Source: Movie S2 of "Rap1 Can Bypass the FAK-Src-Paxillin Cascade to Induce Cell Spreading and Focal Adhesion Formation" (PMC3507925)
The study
The authors film cells settling on an extracellular matrix protein and build image analysis tools to measure cell area, edge movement and shape over time. They ask what the small GTPase Rap1 does in this process and how it relates to Src kinase signalling.

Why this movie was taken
It is the representative Rap1-activated example, the partner of a movie of an untreated cell. A549-Epac1 cells (human A549 carcinoma cells expressing Epac1) were trypsinised, kept in suspension for 1 hour, then plated on fibronectin with 100 µM 007, a cAMP analogue that activates Rap1 through Epac1. The cells express GFP-Lifeact, which labels filamentous actin; it is shown in greyscale, brighter where there is more signal. Single panel, one cell, live epifluorescence through a 63× objective. One frame every 5 min; the printed clock gives time after plating, from 30 to 210 min. Scale bar 10 µm. No Src inhibitor is present.

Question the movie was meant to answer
With Rap1 activated, how do the cell's contact area, outline and edge activity behave over time after plating on fibronectin?

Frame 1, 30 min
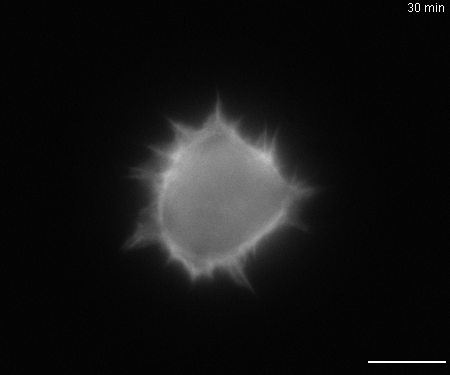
The system is a single human lung carcinoma cell re-establishing contact with matrix after suspension. In such cells, integrins bind fibronectin and connect through adaptor proteins to actin. Actin polymerisation then pushes the membrane outward, while the contractile cortex and membrane tension resist. 007 binds Epac1, an exchange factor that loads Rap1 with GTP. In other work, Rap1 binding to talin supports integrin activation, adhesion and spreading (PMC5701058), and 007 alone promotes spreading of other Epac1-expressing cells (PMC4547084). The experiment asks how this changes contact area, outline and edge dynamics. GFP-Lifeact reports filamentous actin, so it shows the machinery that drives the edge rather than the adhesions or Rap1 activity itself.

At 30 min the cell has attached but has barely spread: its body is only about 16 by 20 µm, and the hazy, even central signal suggests a still-thick cell, with out-of-focus light hiding any basal fibres. F-actin is concentrated in a cortical rim. From it the cell extends tapering, actin-containing spikes up to about 5 µm long on nearly all sides, some joined at their bases by faint webs of actin. These are probably filopodia or small protrusions probing fibronectin, although some could be retraction fibres; one frame cannot tell. No broad lamella or dominant front is visible, so the cell is not yet clearly polarised.

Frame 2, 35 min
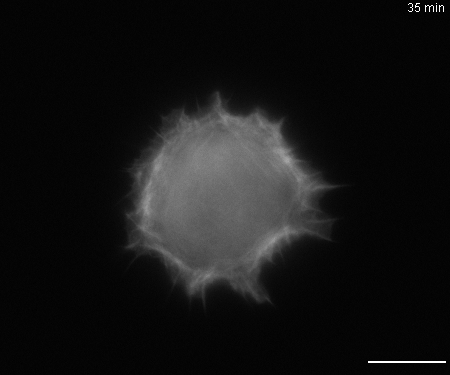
The cell is now spreading on all sides: its body widens from about 18 to about 22 µm mean diameter in 5 min. Several spikes on the left and at the top keep their tips almost where they were while the F-actin-rich body moves out toward them and shortens their free length. This argues that these are anchored protrusions rather than retraction fibres. Probably integrins hold the tips on fibronectin while branched actin assembly fills the gaps between them, as the new webbed, ribbed margin suggests.

Advance is uneven. On the lower right, two protrusions extend well ahead while the edge between them follows more slowly, so a straight margin becomes concave. Its dense F-actin band is not pinned: it moves out by roughly 1.5 µm, about as far as the rim on the left. It may be a contractile bundle under tension between adhesions, carried outward as the contacts advance. Fine filaments inside the margin and a dimmer centre suggest flattening, though sharper focus would also contribute. Rap1-driven integrin activation could favour this spreading, but one treated cell cannot show that.

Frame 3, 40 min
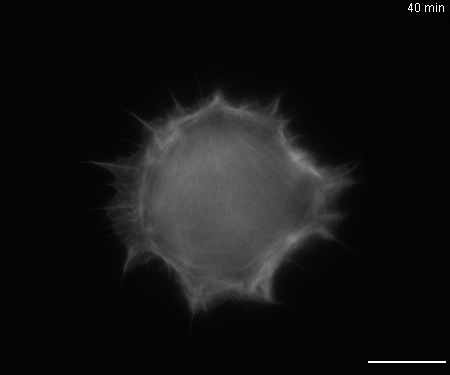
The cell is still spreading at a similar rate, with most advance on the left, right and lower sides and least at the lower left. On the left, the webbed, spike-ribbed margin grows about 2 µm beyond its former edge, with new spikes reaching further, while the dense F-actin band behind it advances only about half as far. The right flank fills in between its protrusions. Probably branched actin is building thin lamella ahead of the old cortical ring, with filopodia-like bundles as ribs.

Elsewhere the margin becomes more polygonal. The topmost spike keeps its tip as F-actin-rich edge fills in behind it, supporting the anchored-protrusion idea. The bottom notch also fills, by 2 µm or more, between two corners that hold or extend. The lower-right and lower-left edges stay concave, but they behave differently: the lower-right band moves out another 1.5 µm and becomes smoother, with fewer spikes, whereas the lower-left edge barely advances. Their curvature fits tension, probably from myosin, drawn between adhesive corners, although neither myosin nor adhesions are labelled. This advance on several sides does not establish a front and rear.

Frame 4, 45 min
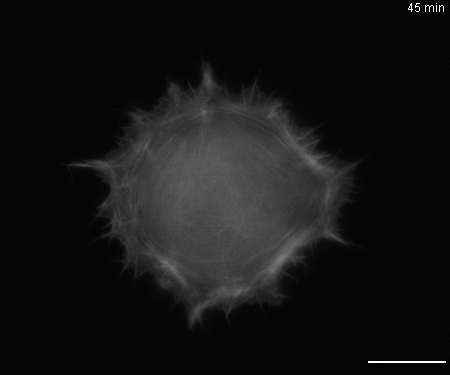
The cell keeps spreading, but its protrusion has moved to the sides that lagged before. The top and upper-left margins advance roughly 2–3 µm as spike-ribbed webs, leaving the old F-actin rim behind as an arc, much as the left flank did earlier. The left and right flanks now gain little, apart from the longest left spike, which extends further.

The concave lower-left and lower-right edges fill out too. Their dense actin bands straighten and now lie inside thin, spiky or ruffled actin that has grown beyond them. So the tension I inferred there slowed protrusion only temporarily. Probably new fibronectin contacts let branched actin build past the bundle, which may still be contractile.

The dimmer interior, with clearer arcs and fine fibres, suggests a flatter cell, though focus may contribute. Protrusion that fills in different sectors in turn makes the outline more even, with no persistent front or rear.

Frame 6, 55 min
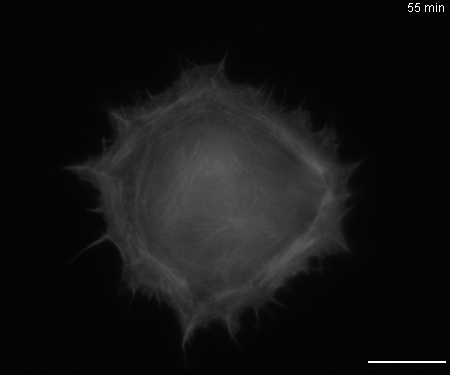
The cell is still spreading, mainly by filling the gaps between anchored corners, but its area now grows at less than half its earlier pace. Its upper and lower margins advance about 1–3 µm in 10 min, most at the lower left, while the flanks gain less. The long left spike and the two on the right keep their tips nearly in place as actin-rich edge moves out around their bases, and the top spike widens into a webbed lobe. This again fits adhesion at the tips, with branched actin probably extending between them. New reach continues too: the bottom corner lengthens, and one lower-left spike grows into a long, curved extension.

Behind this margin, F-actin forms straighter bundles that line up into a many-sided frame, most clearly along the upper left and upper right. The lower bands stay nearly fixed while the margin moves ahead, as expected of a contractile frame held by adhesions. My earlier "more even" outline needs qualifying: it remains distinctly cornered, though without a clear front or rear. Dimmer bundles may reflect bleaching or focus, so they do not establish actin loss.

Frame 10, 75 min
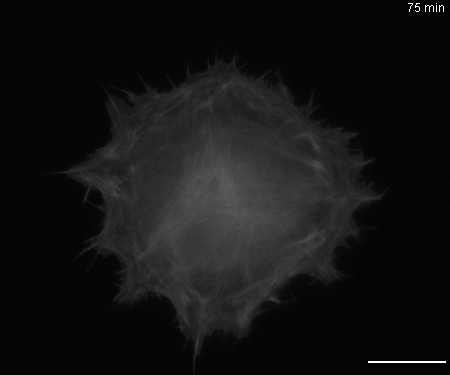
The cell is still spreading, but more slowly, while it remodels the actin frame behind its margin. The right and upper-right margin moves out about 2–3 µm in 20 min, whereas the concave lower-right edge and parts of the left edge barely move. The left spike has broadened into a webbed triangular corner, and the gap between the bottom corners fills as a lobe with a new long spike. Spikes come and go elsewhere, so local edge activity continues without a clear front.

The straight frame proves transient: its upper-right bundle splits into strands, then thins to a short, dense F-actin remnant that stays nearly in place, perhaps near an adhesion. Finer actin arcs form farther out, and the lower-left band also fades. Meanwhile, fine fibres fan from the centre toward the edge. The cell is probably rebuilding its tension-bearing network on newer contacts through bundle disassembly and new assembly, though sharper focus may help reveal the fibres.

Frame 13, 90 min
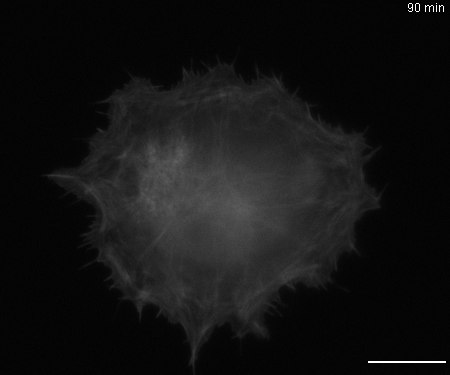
The cell keeps its reach and goes on adding area at almost the same slow pace, about 8% in 15 min, by filling gaps between corners that hardly move. The left, right and bottom tips stay nearly in place, while the concave edges beside the left spike and between the lower-left and bottom corners advance by up to about 3 µm. The bottom spike thickens into a webbed corner. This again fits branched actin building between adhesive tips, with spikes still turning over all round and no front.

The F-actin network behind the edge keeps reorganising. The dense upper-right remnant disappears, a long arc consolidates beneath the top margin, and a short, dense bundle appears along the filled lower-left edge. One straight fibre left of centre persists, so it is probably anchored.

New by 90 min, and absent 5 min earlier, is a mottled F-actin patch about 6 by 10 µm in the left interior. It is probably a burst of cortical actin assembly, such as a ventral actin wave, but dorsal ruffling or podosome-like clusters are possible; this frame cannot distinguish them.

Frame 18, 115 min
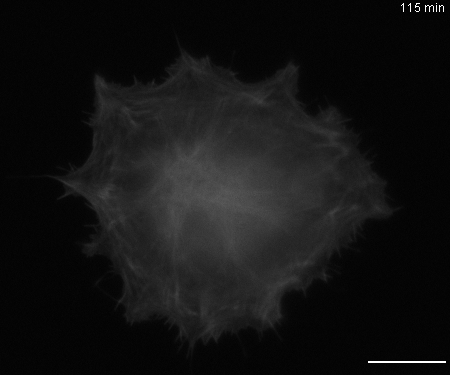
The cell is now reshaping its edge more than spreading: gains at some corners are partly offset by inward movement between them. The upper-left, upper-right and right corners extend by about 2–3 µm, and a lobe fills out beside the bottom corner, whose tip draws back about 2 µm. Meanwhile the edges on either side of the left spike smooth and bow slightly inward, as does part of the top margin, with actin bundles running along them. This fits a tense, probably myosin-driven cortex strung between adhesive corners, with protrusion favoured at the corners. There is still no lasting front.

The mottled F-actin patch faded within 5–10 min, then a smaller one flared nearby at 110 min and was largely gone by 115 min. Such brief, repeated bursts argue against stable podosomes and favour pulsed assembly, although ventral and dorsal origins remain unresolved. The straight fibre I called anchored is no longer distinct, while other fibres now run from the centre toward the bottom edge, so this interior network also turns over.

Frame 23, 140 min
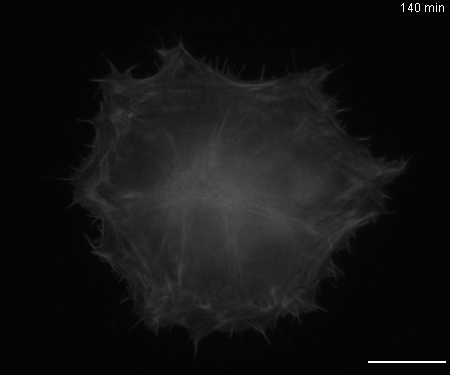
The cell still gains a little area, about 5% in 25 min and no slower than before, but mostly it redistributes its adhesion and protrusion. The upper-right corner reaches about 4 µm farther out, the lower-right notch fills in, and a new tip forms above the old right corner, which draws back. Meanwhile the left and lower-left corners blunt or pull in. Corners are therefore less fixed than I suggested earlier: the cell probably releases some contacts as it builds others, still without a lasting front.

Between the top corners, the edge smooths into a thin, concave F-actin arc, as expected of a contractile bundle under tension. The spikes beyond it are probably partly retraction fibres, although filopodia could look the same.

Another mottled F-actin burst flared at 125 min and had mostly faded 5 min later, supporting pulsed assembly. By contrast, the fibres toward the bottom persist and sharpen. A short, dense F-actin bundle near the left corner moved steadily inward by about 3 µm, probably through retrograde flow or a sliding adhesion.

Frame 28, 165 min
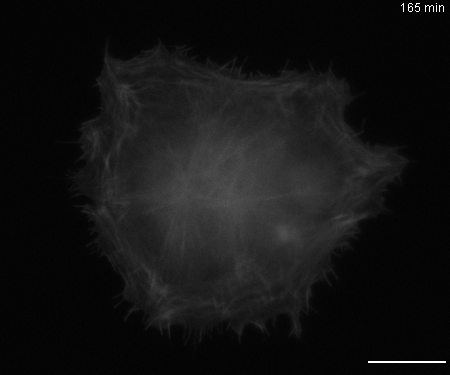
The cell is now holding its contact area roughly steady, gaining only about 3%, while its edge keeps cycling between advance and withdrawal. Across the top, the notch between the two left-hand corners fills by about 2 µm, and the concave edge farther right advances slightly, leaving its actin arc just behind new, obliquely angled spikes. As at 45 min, a tensed bundle slows protrusion there without stopping it. The upper-right corner broadens and a ruffled lobe grows from the upper-left flank from about 155 min, while the old bottom tip is lost and the lower-right corner pulls in, leaving a few spikes. The right tip barely moves, so adhesion there is probably longer lived.

Inside, diffuse F-actin bursts flare at 150 and 160 min in different places, supporting pulsed assembly. A compact spot appears on the lower right by 155 min, sharpens by 160 min and remains at 165 min, having moved about 3–4 µm inward. It lasts longer than the diffuse bursts, so it may be a different structure or a slowly travelling focus of assembly. The persistent bottom fibres I described have now given way to a finer fan, so they too turn over.

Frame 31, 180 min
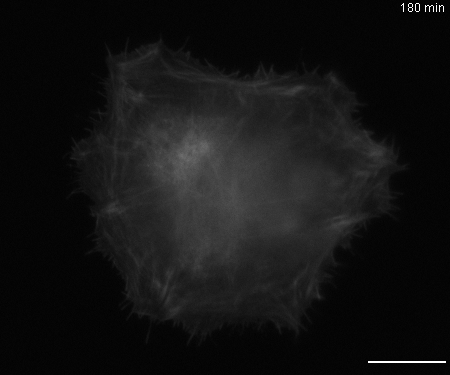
The cell is holding its spread area while rounding out one side and pulling in another. On the right, the concave edges above and below the right corner fill by about 1–2 µm as the corner itself blunts. Adhesion there is therefore less durable than I suggested, and protrusion again probably builds between contacts. On the left, a pointed protrusion reaches out by 175 min and largely withdraws by 180 min, while the upper-left flank draws in about 1 µm. Such brief extension without lasting gain suggests that new contacts do not all mature.

By 180 min, a mottled F-actin burst, about 8 µm across, has appeared left of centre; it was absent 5 min earlier. It resembles the 90 min burst and again favours pulsed cortical assembly. The compact lower-right spot persists to 175 min, broadening before it fades, so it is slower than most bursts. Short, dense bundles near the right and top edges persist, probably as tension-bearing actin near adhesions, while the central fibres become less distinct.

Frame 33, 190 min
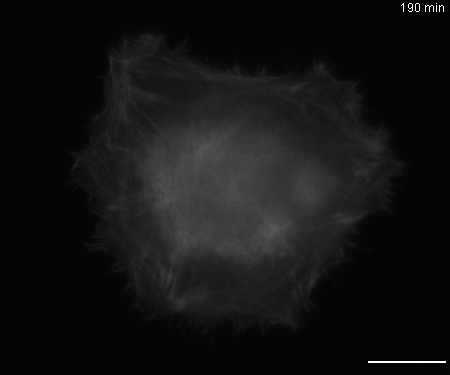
The cell is still holding its area roughly steady, losing only about 1%, as small gains along its upper edge are slightly outweighed by losses below. Both upper corners push out about 1 µm, the left one as a ruffled lobe beyond its old actin bundle, while the margin from the lower left across the bottom draws in by about 1 µm and the lower right by less. The right tip stays put. This fits local protrusion balanced by retraction, and so slight a shift does not establish a front.

The left-of-centre F-actin burst spreads and dims by 185 min and has mostly dispersed by 190 min. A faint lower-right patch brightens by 185 min and then broadens, so assembly there outlasts most earlier bursts; a rounder, hazier patch nearer the right tip brightens with it. The central fibre fan is now largely lost in an even haze that ends abruptly at a dimmer zone near the bottom, perhaps where the thicker cell body meets thin lamella. The margin stays in reasonable focus, so the centre may have thickened or its fibres dispersed; epifluorescence cannot separate these.

The dense bundles near the left and top edges weaken, so the top one is less persistent than I suggested; those on the right and lower left remain, probably still bearing tension.

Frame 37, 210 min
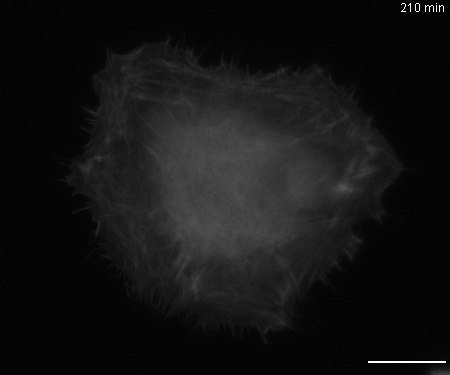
The cell is still reworking its margin, with modest local gains and its overall size nearly steady. The upper-left flank pushes out about 2 µm: a projection appears by 200 min and is webbed in by 210 min. The upper-right side evens out as its corner trims back and the shallow notch beside it fills, making a smooth edge toward the largely unmoved right tip, while small spiky lobes grow below a lower-right indentation. This again fits branched actin building between adhesive corners, with retraction elsewhere.

The long-lived lower-right F-actin patch is gone by 205 min, although the rounder patch near the right tip remains. Other bursts flare in the lower-left interior at 200 min and the upper-left at 205 min, each gone one frame later, so pulsed assembly continues late. The frame also turns over: the top arc gives way to finer parallel fibres, and dense bundles brighten inside the right tip as the older one below fades.

Overall, this cell grew from a body about 16 by 20 µm to one about 40 by 35 µm, roughly fourfold in area and mostly early, then kept a dynamic, cornered edge without a lasting front. Rap1's contribution requires comparison with untreated cells.

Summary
The cell spreads by pairing adhesion to fibronectin with actin assembly at its edge, while cortical tension probably resists. In other work, Rap1 supports talin-dependent integrin activation (PMC5701058); here GFP-Lifeact shows only F-actin. At 30 min the cell body was about 18 µm in mean diameter, with a dense cortical rim and spikes on nearly all sides. By 45 min it was about 29 µm: webbed, ribbed margins had advanced unevenly round the cell, leaving the old rim behind as arcs. Spike tips often held while edge filled in between them, so they were probably adhesive anchors. After 45 min growth slowed to less than half, and by 90 min the straight peripheral bundles had frayed and been replaced by finer fibres. From about 115 min extension at some corners was largely offset by withdrawal elsewhere, and from about 165 min area was flat. Edge spikes, bundles and interior actin bursts kept turning over to 210 min, when the body measured about 40 by 35 µm.

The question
Partly answered. With Rap1 activator present, the cell's footprint rises from about 250–270 µm² at 30 min to 690 at 45 min, 970 at 90, 1060 at 140 and 1090 at 165 min, then stays level: roughly fourfold overall. The outline goes from compact and spiky to broad and cornered, with corners that move, blunt or disappear and no lasting front. Edge activity shifts from mostly advance to local advance balanced by retraction, but never stops. The study's untreated example (Movie S1) covers only about 600–690 µm² after 90 min and keeps thick peripheral bundles that this cell loses. That fits Rap1 activation favouring wider spreading and weaker peripheral bundles, but it is one cell against one. In the multi-cell movies, some control cells given 007 also elongate, so the lack of a front here may not be general. Epifluorescence shows the footprint, not true contact; haze makes the 30 min area uncertain, and the first 30 min are missing.

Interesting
1. Mottled F-actin bursts flare inside the cell (90, 110, 125, 150, 160, 180, 200 and 205 min), mostly fading within 5–10 min; two lower-right patches last longer (155–175 and about 185–200 min). They could be dorsal ruffles or ventral actin waves; in other cells the integrin waves that follow ventral actin waves live about 7 min (PMC3206032). I am confident they recur, unsure of their origin. Test: TIRF every few seconds with an Arp2/3 marker, then Arp2/3 inhibition.

2. Several early spikes keep their tips while webbed edge fills around their bases (30–55 min), so spikes may place the adhesions that guide spreading. Moderately confident. Test: image paxillin with Lifeact, and inhibit formins or ablate single spikes.

3. Dense peripheral bundles lie along straight or concave edges, yet protrusion later passes them (lower edges at 45 min; top at 165 min). The lower-right one first travels outward with the edge (30–40 min) and then nearly stops as new margin forms beyond it. Such bundles may brake advance through tension until new contacts form outside. The sequence is clear, the tension inferred. Test: image myosin II, cut bundles by laser, or inhibit ROCK and track local edge speed.

